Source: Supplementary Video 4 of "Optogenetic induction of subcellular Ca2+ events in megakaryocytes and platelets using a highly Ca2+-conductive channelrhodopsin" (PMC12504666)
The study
The authors use ChR2 XXM2.0, a blue-light-gated cation channel with raised calcium conductance, to let calcium into chosen parts of cultured mouse bone marrow megakaryocytes (the cells that make platelets), and study how the cells respond.

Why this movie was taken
Earlier experiments delivered the channel by virus. This one appears to be the matching test on a megakaryocyte from the new transgenic mouse line, in which Pf4-Cre switches on EYFP-tagged ChR2 XXM2.0 in megakaryocytes and platelets (matched from its place in the text and the 1 min illumination). The cell is spread on fibrinogen. Single greyscale brightfield view, imaged with 633 nm red light; no fluorescence is shown. The blue dashed rectangle marks the part of the cell edge lit with 488 nm light for 1 min; the cell is then observed for 20 min, as labelled. The methods give one image every 30 s; no clock is printed. Scale bar 10 µm.

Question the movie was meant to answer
Does the shape or position of the megakaryocyte change after blue light is applied to one part of its edge, and if so, how and where?

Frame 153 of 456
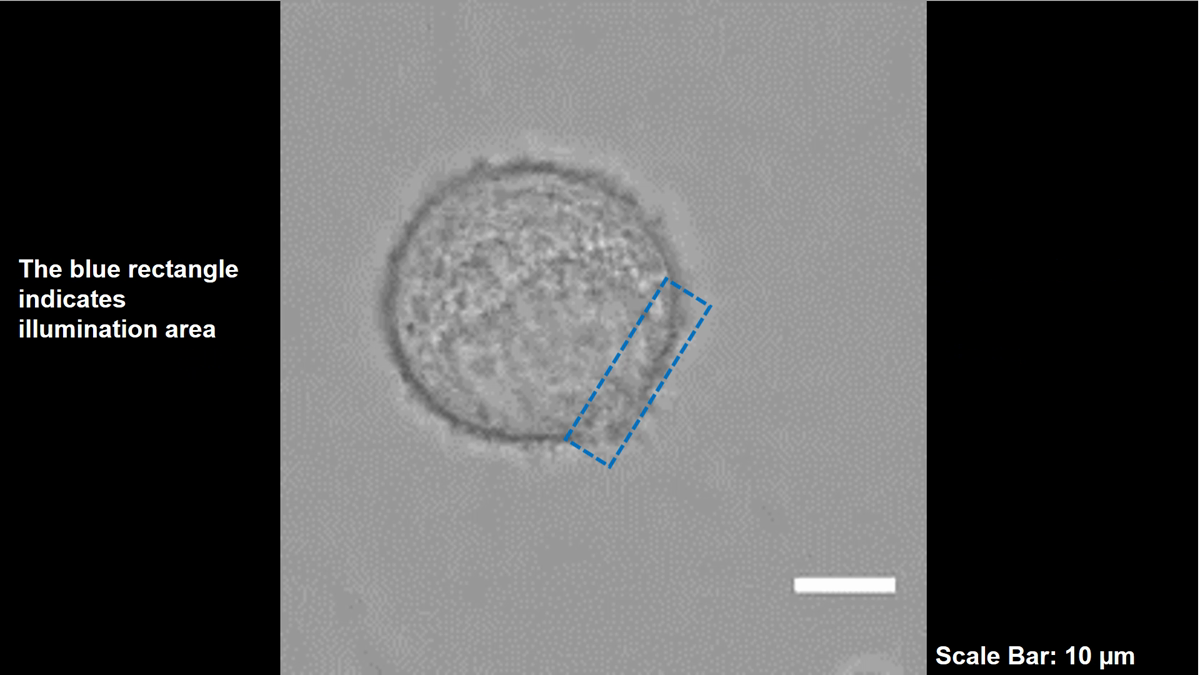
The subject is a megakaryocyte, the large polyploid bone marrow cell that makes platelets, held on fibrinogen. Integrin αIIbβ3 is its main fibrinogen receptor; it couples the ligand to the actin-myosin cortex, and the balance between actin-driven protrusion, adhesion and myosin contraction sets where the edge advances or withdraws. Calcium influences all three: in other cells it activates myosin through calmodulin and myosin light-chain kinase, and it supports integrin activation and calpain-driven adhesion turnover. Here, ChR2 XXM2.0 should let calcium (with sodium) in mainly through the membrane lit at 488 nm, testing whether a local calcium signal can steer the edge. The red imaging light should barely open the channel.

The cell is now compact and nearly round, about 28 µm across, with a dark rim suggesting a thick, steep margin and only a narrow, ragged fringe of probable small ruffles outside it; no broad lamella or proplatelets are visible. Granular cytoplasm fills one side, while the smoother area toward the targeted edge may overlie the multilobed nucleus. Within the target, the margin is already less crisp and slightly angular at one end. Without an earlier frame or a clock, I cannot tell whether this preceded the light or is an early response.

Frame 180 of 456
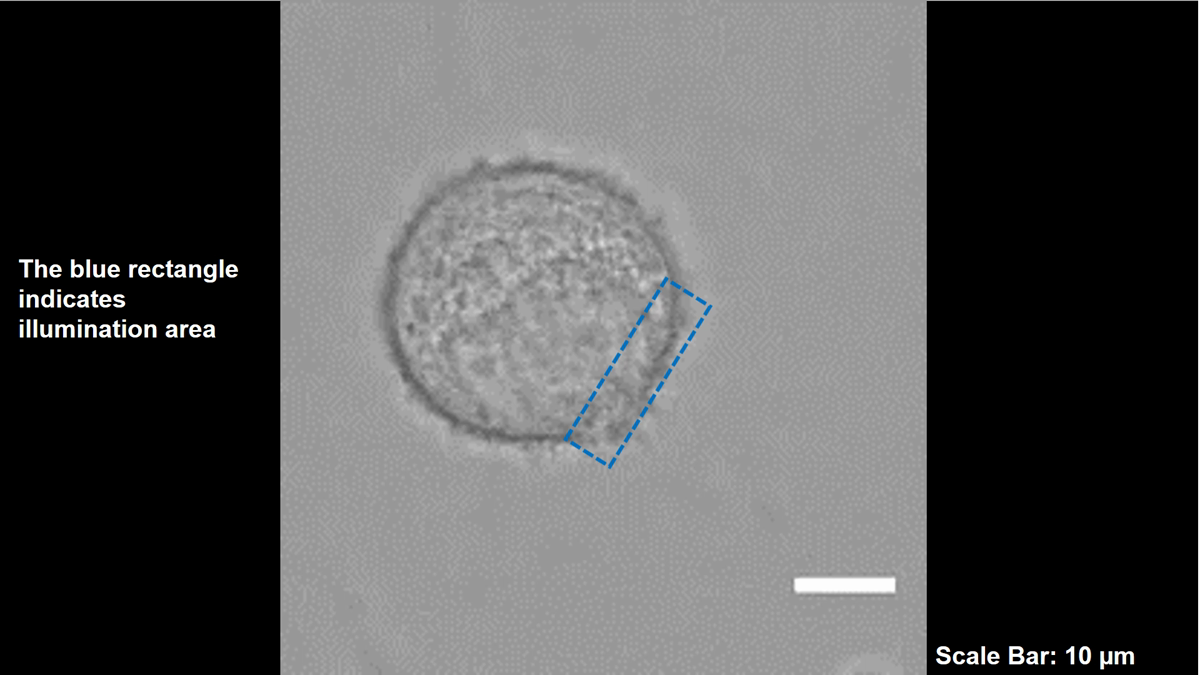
The megakaryocyte shows no detectable response over this interval. Its margin neither advances nor withdraws, inside the target or elsewhere, and the narrow fringe keeps the same ragged outline. Even the individual cytoplasmic granules stay in place. In a living cell, granules usually jitter and small ruffles remodel within 30 s, so this match is probably the same recorded image held on screen rather than true stillness of the cytoskeleton.

The interval therefore cannot show that the cell resisted a calcium signal, or that any calcium entry was too weak to shift the balance of protrusion, adhesion and contraction. It does give a stable reference: a round cell with a continuous dark rim, less crisp only along the targeted edge. Whether that blurred stretch preceded the light remains open, and later displacement can be judged against it.

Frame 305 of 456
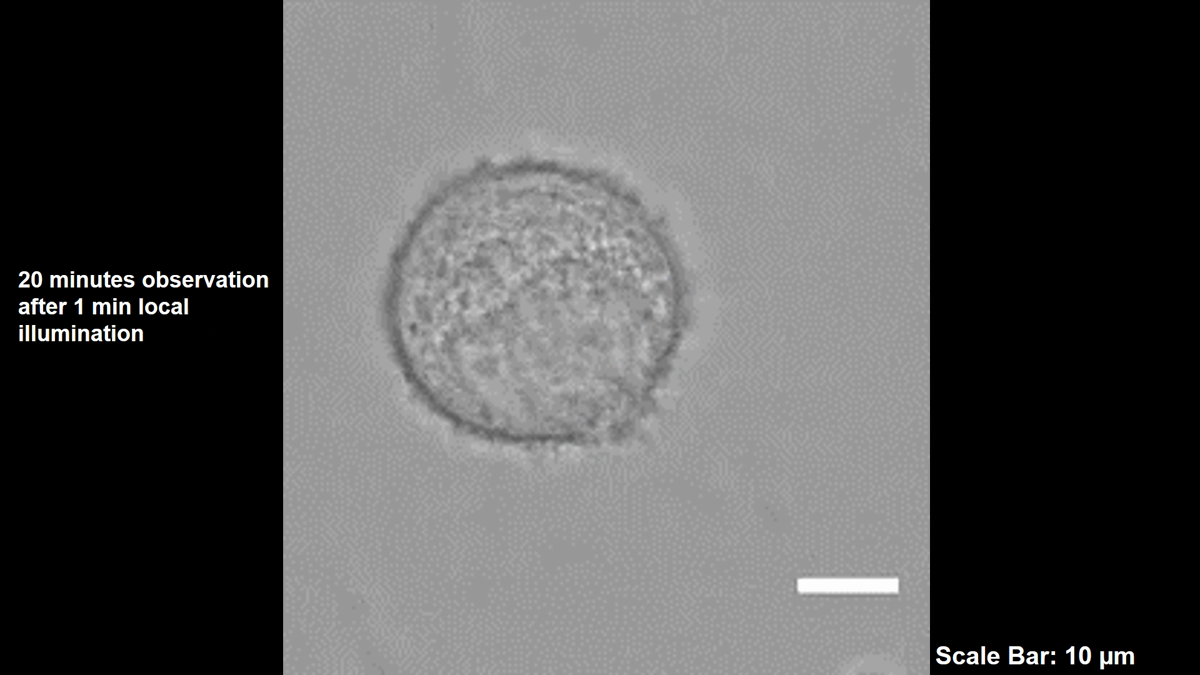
The megakaryocyte still shows no shape response as the movie passes to its post-illumination section. It keeps its round outline, its fringe and even its granule pattern, and its slight displacement matches that of the whole image panel, so it has not migrated. The match suggests the same recorded image, or one very close to it, so this is probably the start of the 20 min series and not evidence of a lasting lack of response.

With the target outline gone, the cell's dark rim can be followed through most of the lit stretch; it breaks up only at one end, in a small, ragged patch. This corrects my earlier description of the whole targeted edge as less crisp. The patch could be a ruffle or weakly attached cortex, but its timing relative to the light is unknown. After the light, the channels should close and pumps clear calcium, while any actomyosin or adhesion changes could develop over minutes.

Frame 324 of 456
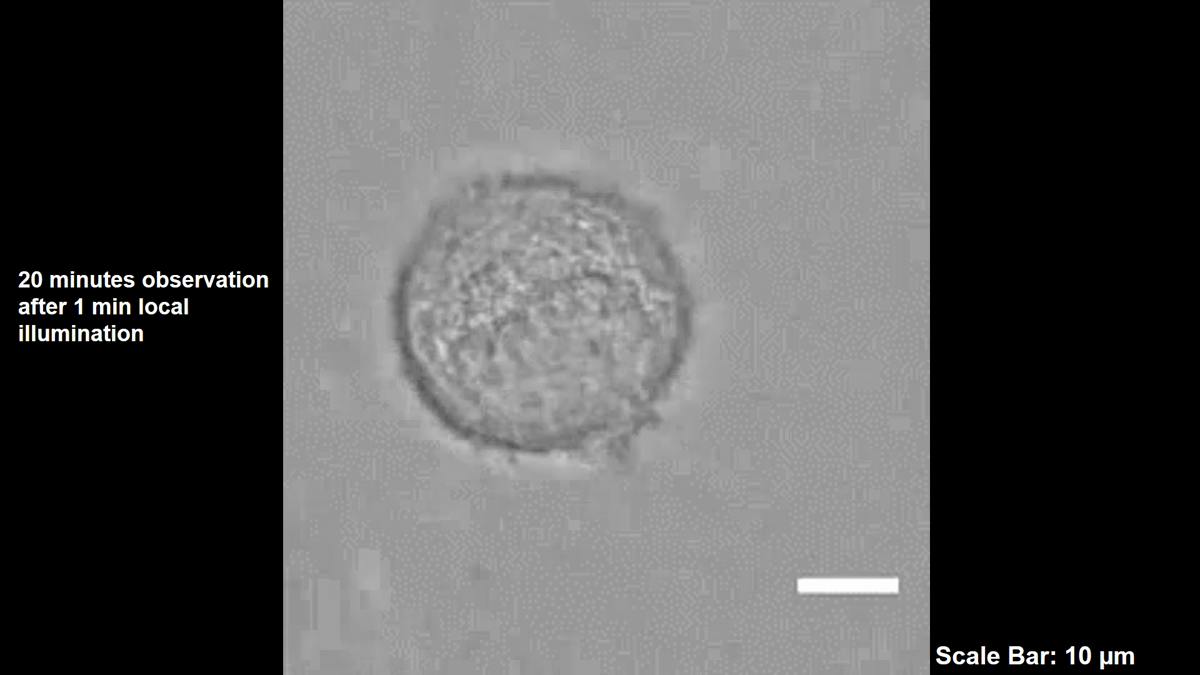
The megakaryocyte is now clearly remodelling. The edge opposite the lit region withdraws by about 1.5 µm, while the edge on the lit side shifts outward by just under 1 µm, so the cell shortens slightly along that axis. Its granules also rearrange, supporting the earlier view that the unchanged frames were one held image.

At the ragged end of the lit stretch, the cell first draws out into a short point. The main contour then pulls inward, leaving a notch and a small irregular tuft outside. This favours local contraction or loosened adhesion there over a spreading lamella; the tuft may be membrane still held to fibrinogen. Calcium-driven myosin or calpain activity is a plausible cause but is not visible here.

The far rim becomes fainter and patchy, perhaps as that margin thins, though defocus could contribute. The unequal edge shifts argue against drift alone, but drift could explain part of the displacement, so directed migration is not yet established.

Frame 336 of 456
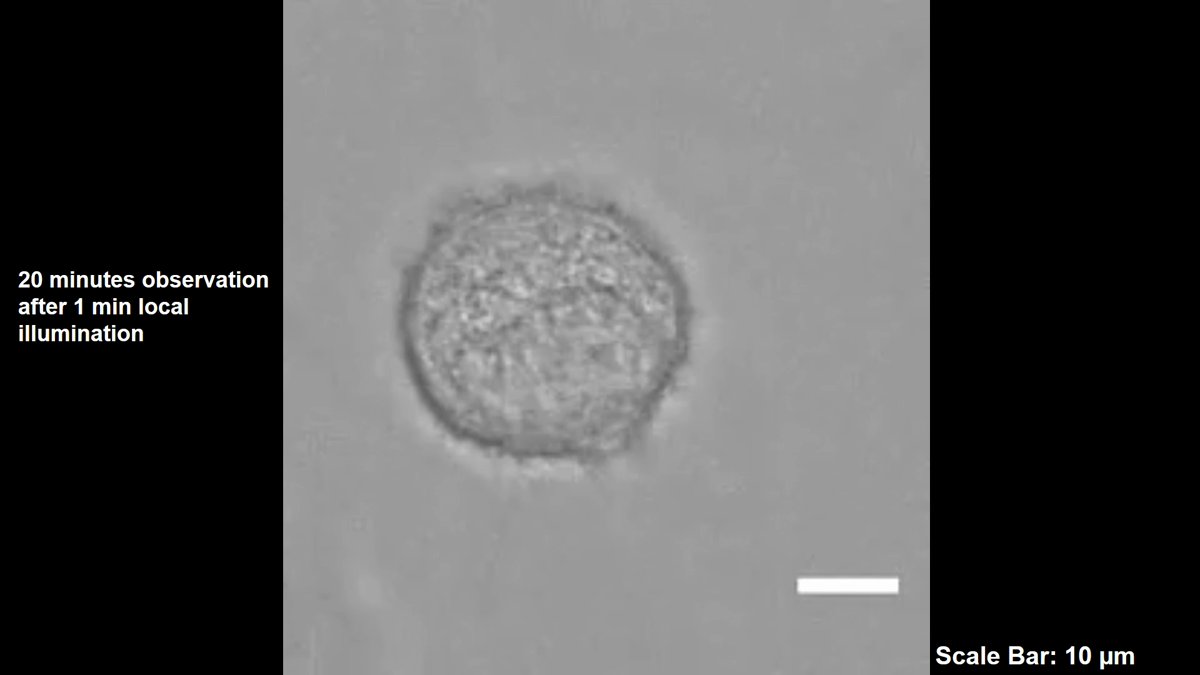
The megakaryocyte keeps shifting, aimed more at the ragged end of the lit stretch than squarely at the lit edge. The margin just past that end moves outward by about 0.6 µm, while the middle of the lit edge barely advances. The far margin, opposite this leading one, withdraws by roughly 1.2 µm, so the cell becomes slightly more compact. The granule-rich band moves just under 1 µm the same way, which fits whole-body displacement better than a lamella spreading from the lit edge. Drift could still contribute, with no clear fixed landmark to exclude it.

At the ragged end, the detached-looking tuft first breaks into fine spikes and is then gone as a separate structure, leaving a flattened, bumpy edge. The cell has probably drawn that membrane back in, or released its hold on fibrinogen, so the notch was short-lived. The far rim briefly sharpens, then gains a ragged fringe outside a thin inner contour. This looks like small ruffles or retraction remnants and weakens my earlier suggestion of steady thinning there. Actomyosin contraction with adhesion release at the far side would fit, but neither is visible.

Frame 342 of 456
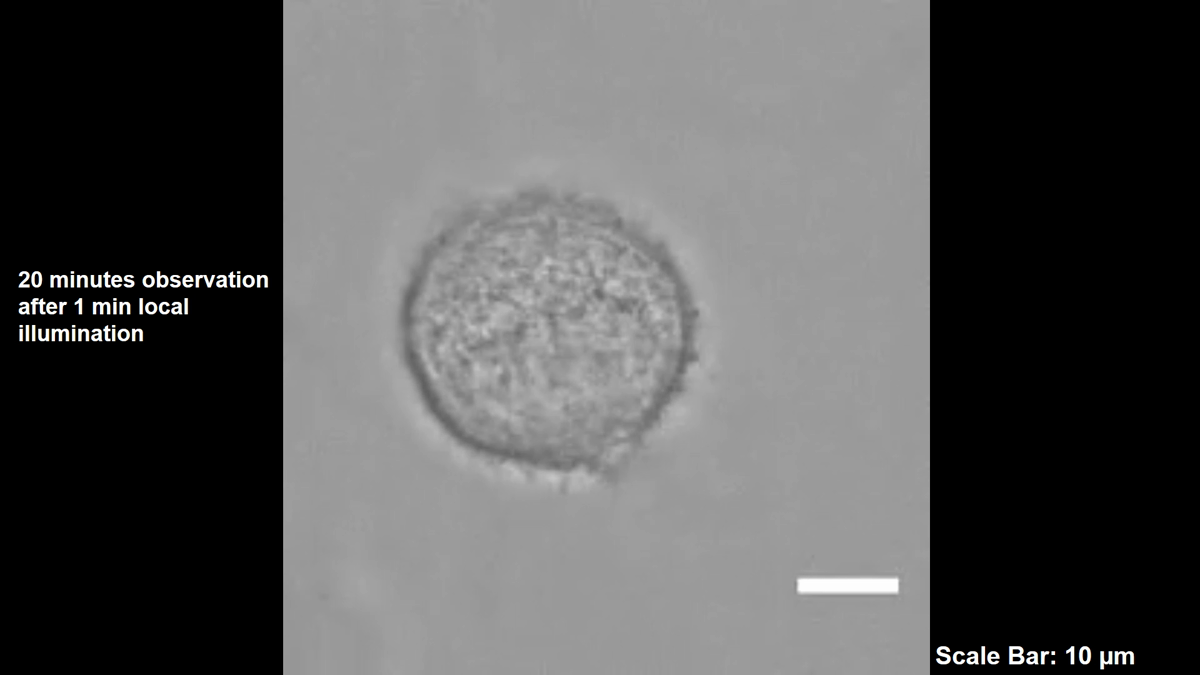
The megakaryocyte keeps shifting the same way, but the balance between its margins has changed. The leading margin just past the ragged end advances by roughly 0.8 µm, the middle of the lit edge by about half as much or a little more, and the far margin follows by about 0.7 µm, so the earlier shortening stops and the cell stays nearly round. The granules move about 1.2 µm with it. The dark rim remains steep along the leading and lit margins with no broad lamella, so whole-body displacement still fits better than spreading, and drift is not excluded.

At the ragged end of the lit stretch, the rim breaks again into a small notch with a pointed tuft outside it. My earlier reading of a short-lived feature being resolved was too simple: this is probably a site of repeated protrusion and retraction, perhaps where cortex or adhesion is weaker. Small knobs also stand out around the opposite end of the lit stretch, where the rim is otherwise firm. On the far side, one shoulder loses its ragged fringe and regains a smoother rim, consistent with membrane being drawn in. Whether residual calcium-triggered actomyosin activity drives any of this is unknown.

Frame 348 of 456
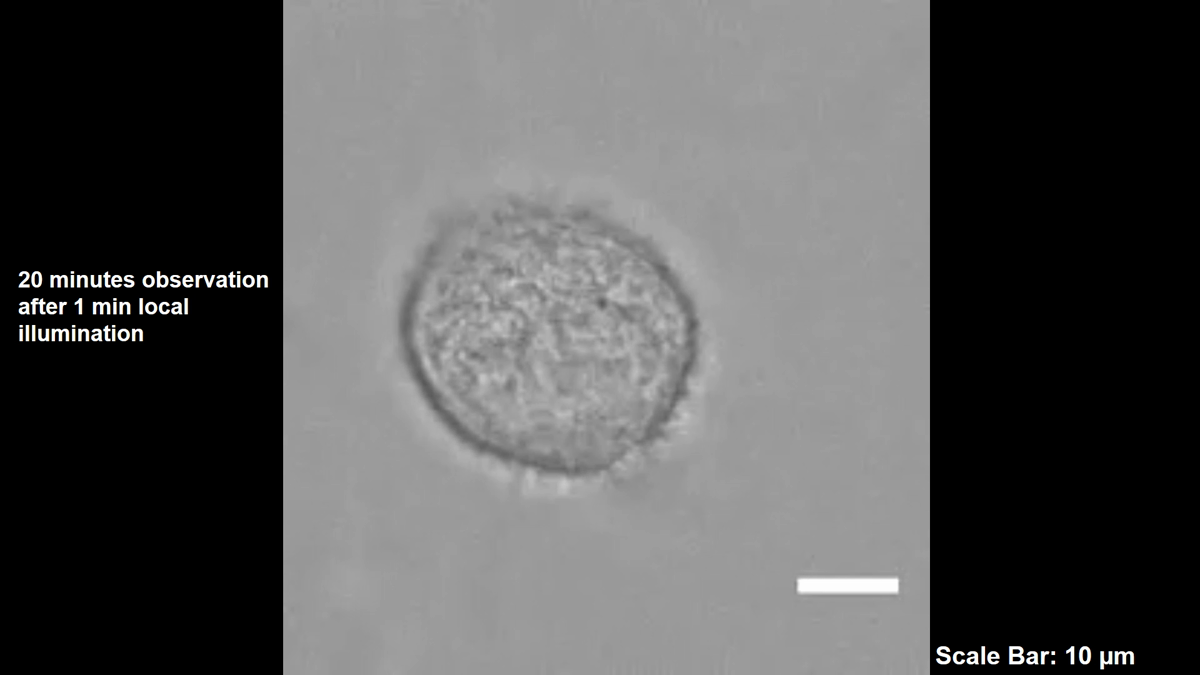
The megakaryocyte keeps shifting and becomes slightly flattened between its leading and far margins. The far margin withdraws by about 1.1 µm and the leading margin advances by about half that, while the lit edge itself now moves out by roughly 0.8 µm. The margins at right angles to the path barely move. A dark granule that can be matched across the interval travels roughly 1 µm the same way, so the cell body moves with its edges. This supports displacement over spreading, though drift along this axis could still contribute.

On the far side, one shoulder straightens and its rim becomes faint and broken beside a ragged margin. Uneven withdrawal, with membrane still partly held to fibrinogen, would fit; local defocus could also blur it.

At the ragged end of the lit stretch, the smooth dark rim now continues across much of the previous notch. The gap sits about 2 µm farther into the lit stretch, where fine projections persist while the knobs at its other end become less distinct. The weak cortex or adhesion I proposed is therefore probably not fixed to one spot. Whether calcium entry started this remains untested here.

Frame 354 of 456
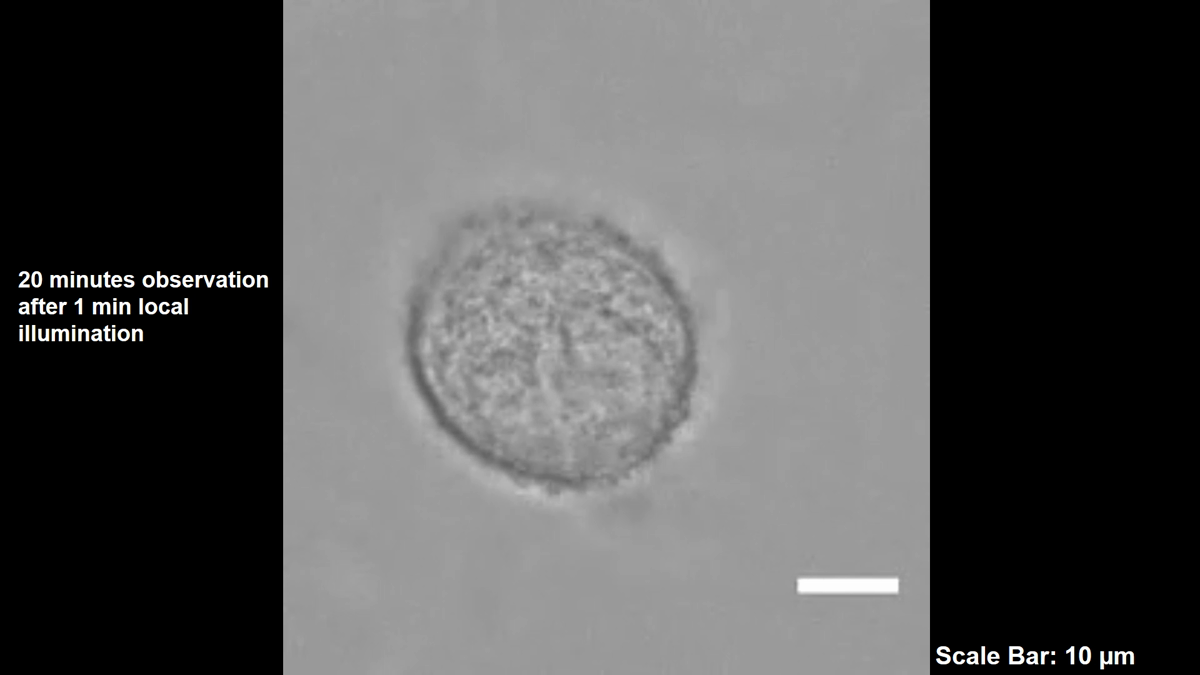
The megakaryocyte keeps moving, and now the front leads. Both the leading margin and the lit edge beside it advance by about 1 µm or slightly more while the far margin follows by about half that, so the slight flattening is undone and the cell becomes nearly round again. The granules travel about 1.3 µm the same way, so the body is still carried along, and drift alone would not produce the unequal edges. Alternating far-side withdrawal and front advance would fit cortical contraction pushing cytoplasm forward, though neither force nor calcium is visible.

The notch within the lit stretch has filled out into a convex, continuous but thin and beaded margin, and the fine projections there shrink to small bumps. The cell has probably pushed weakly supported membrane outward and is rebuilding cortex beneath it, further supporting a transient weakness. On the far side, the shoulder rim stays faint and broken and its neighbour turns knobbly, consistent with slack membrane behind a withdrawing edge, although defocus could contribute.

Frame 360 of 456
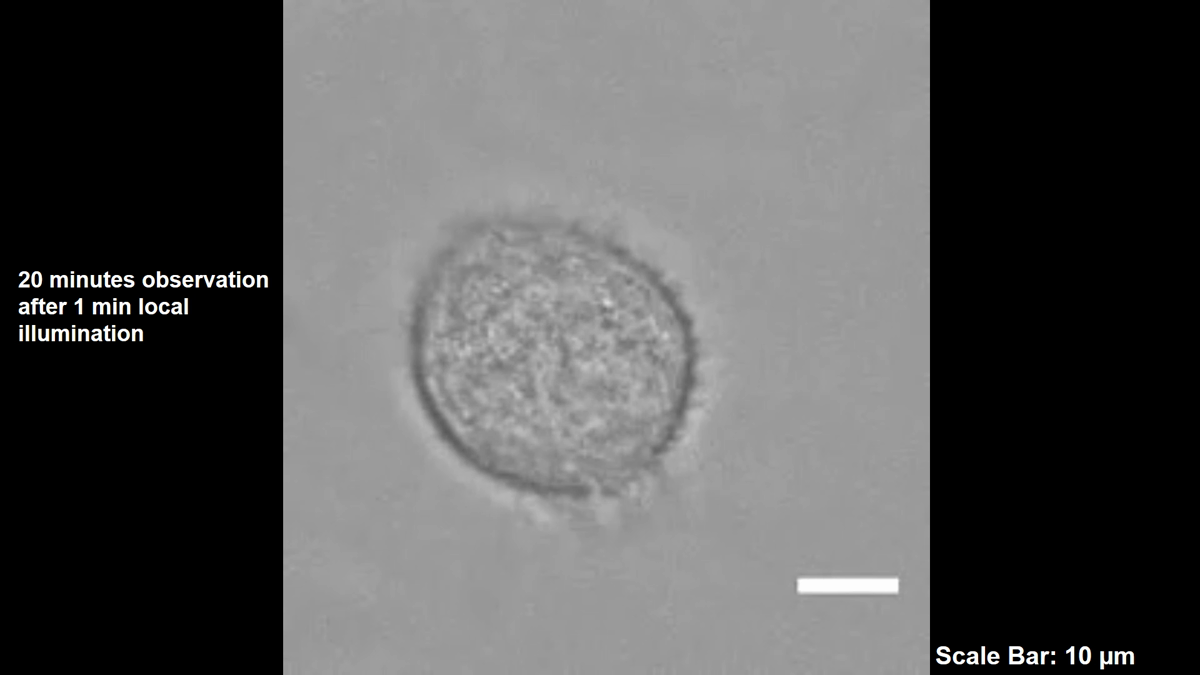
The megakaryocyte keeps moving past the ragged end of the lit stretch rather than squarely toward the lit edge. The leading margin there advances by about 1.1 µm and the far margin follows by roughly 0.7 µm, while the lit edge itself gains only about 0.3 µm. The granules travel roughly 1.3 µm along the same path and the opposite flank barely shifts, so the cell body is still carried along, although drift could contribute. Granular texture is also spreading into the smoother front half, which now looks nearly as granular as the rear; granules or internal membranes may be redistributing, or the plane of focus may have changed.

The rebuilt margin within the lit stretch does not last. The dark rim opens again there, over about 6-8 µm, and pale, ragged tufts lie outside it. My earlier reading that cortex was being restored was therefore premature. Repeated loss of contour in this sector suggests cycles of protrusion and retraction, or small blebs where the cortex detaches, but brightfield cannot separate these.

Fine spikes now fringe the rest of the lit stretch, probably small filopodia or retraction fibres still held to fibrinogen. On the far side the knobby rim becomes smoother and more continuous, as if slack membrane has been taken up, though a focus change could sharpen it too.

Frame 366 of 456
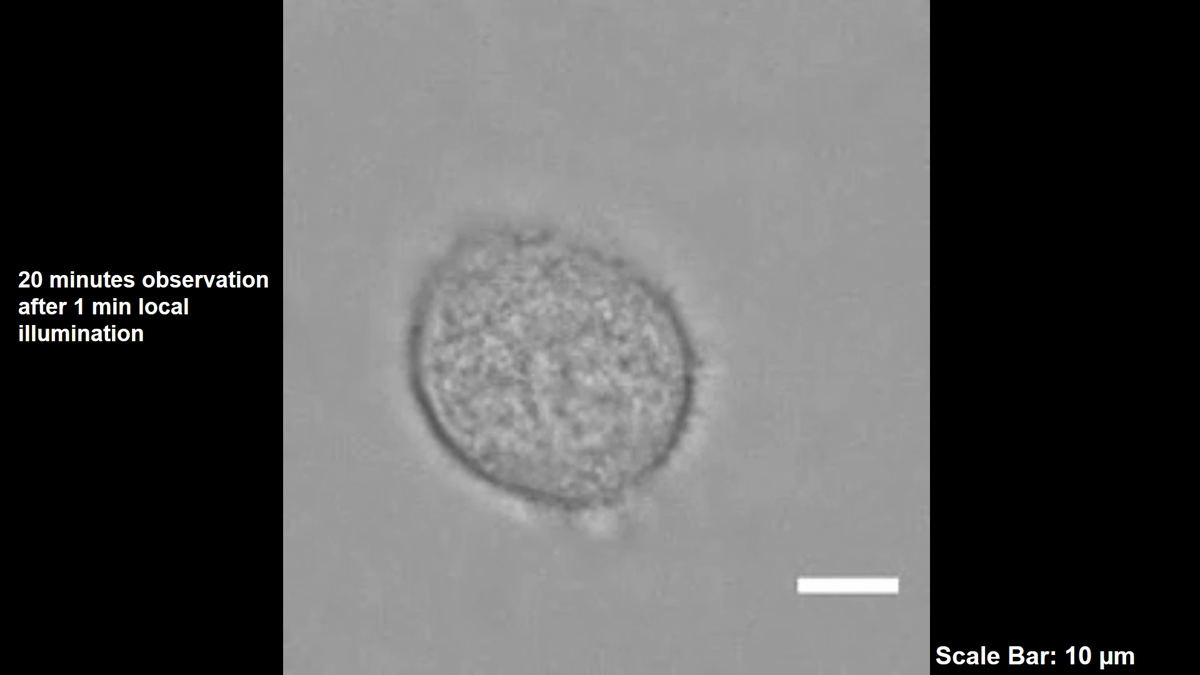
The megakaryocyte advances again, with its leading margin and far margin each moving by a little over 1 µm, while the lit edge moves out by about half that. Length along the path is therefore nearly unchanged. The granules travel about 1.2 µm the same way and the flanks largely hold their positions, so the body still moves with its edges, though drift could contribute. Granular texture is now about as strong in the front half as in the rear, so the smooth zone seen earlier is no longer distinct.

Within the lit stretch, the open sector bulges outward and its rim closes to a gap of about 2 µm. This second filling of the same sector supports cycles of opening and resealing, with cortex probably re-forming under newly pushed-out membrane. One pale patch outside moves along with the cell, so it is more likely a bleb or optical halo than a remnant stuck to fibrinogen. The spikes along the rest of the lit stretch shorten to small bumps.

On the far side, the rim that had smoothed breaks up again, with a ragged fleck at its edge. Uneven withdrawal fits, but defocus could contribute.

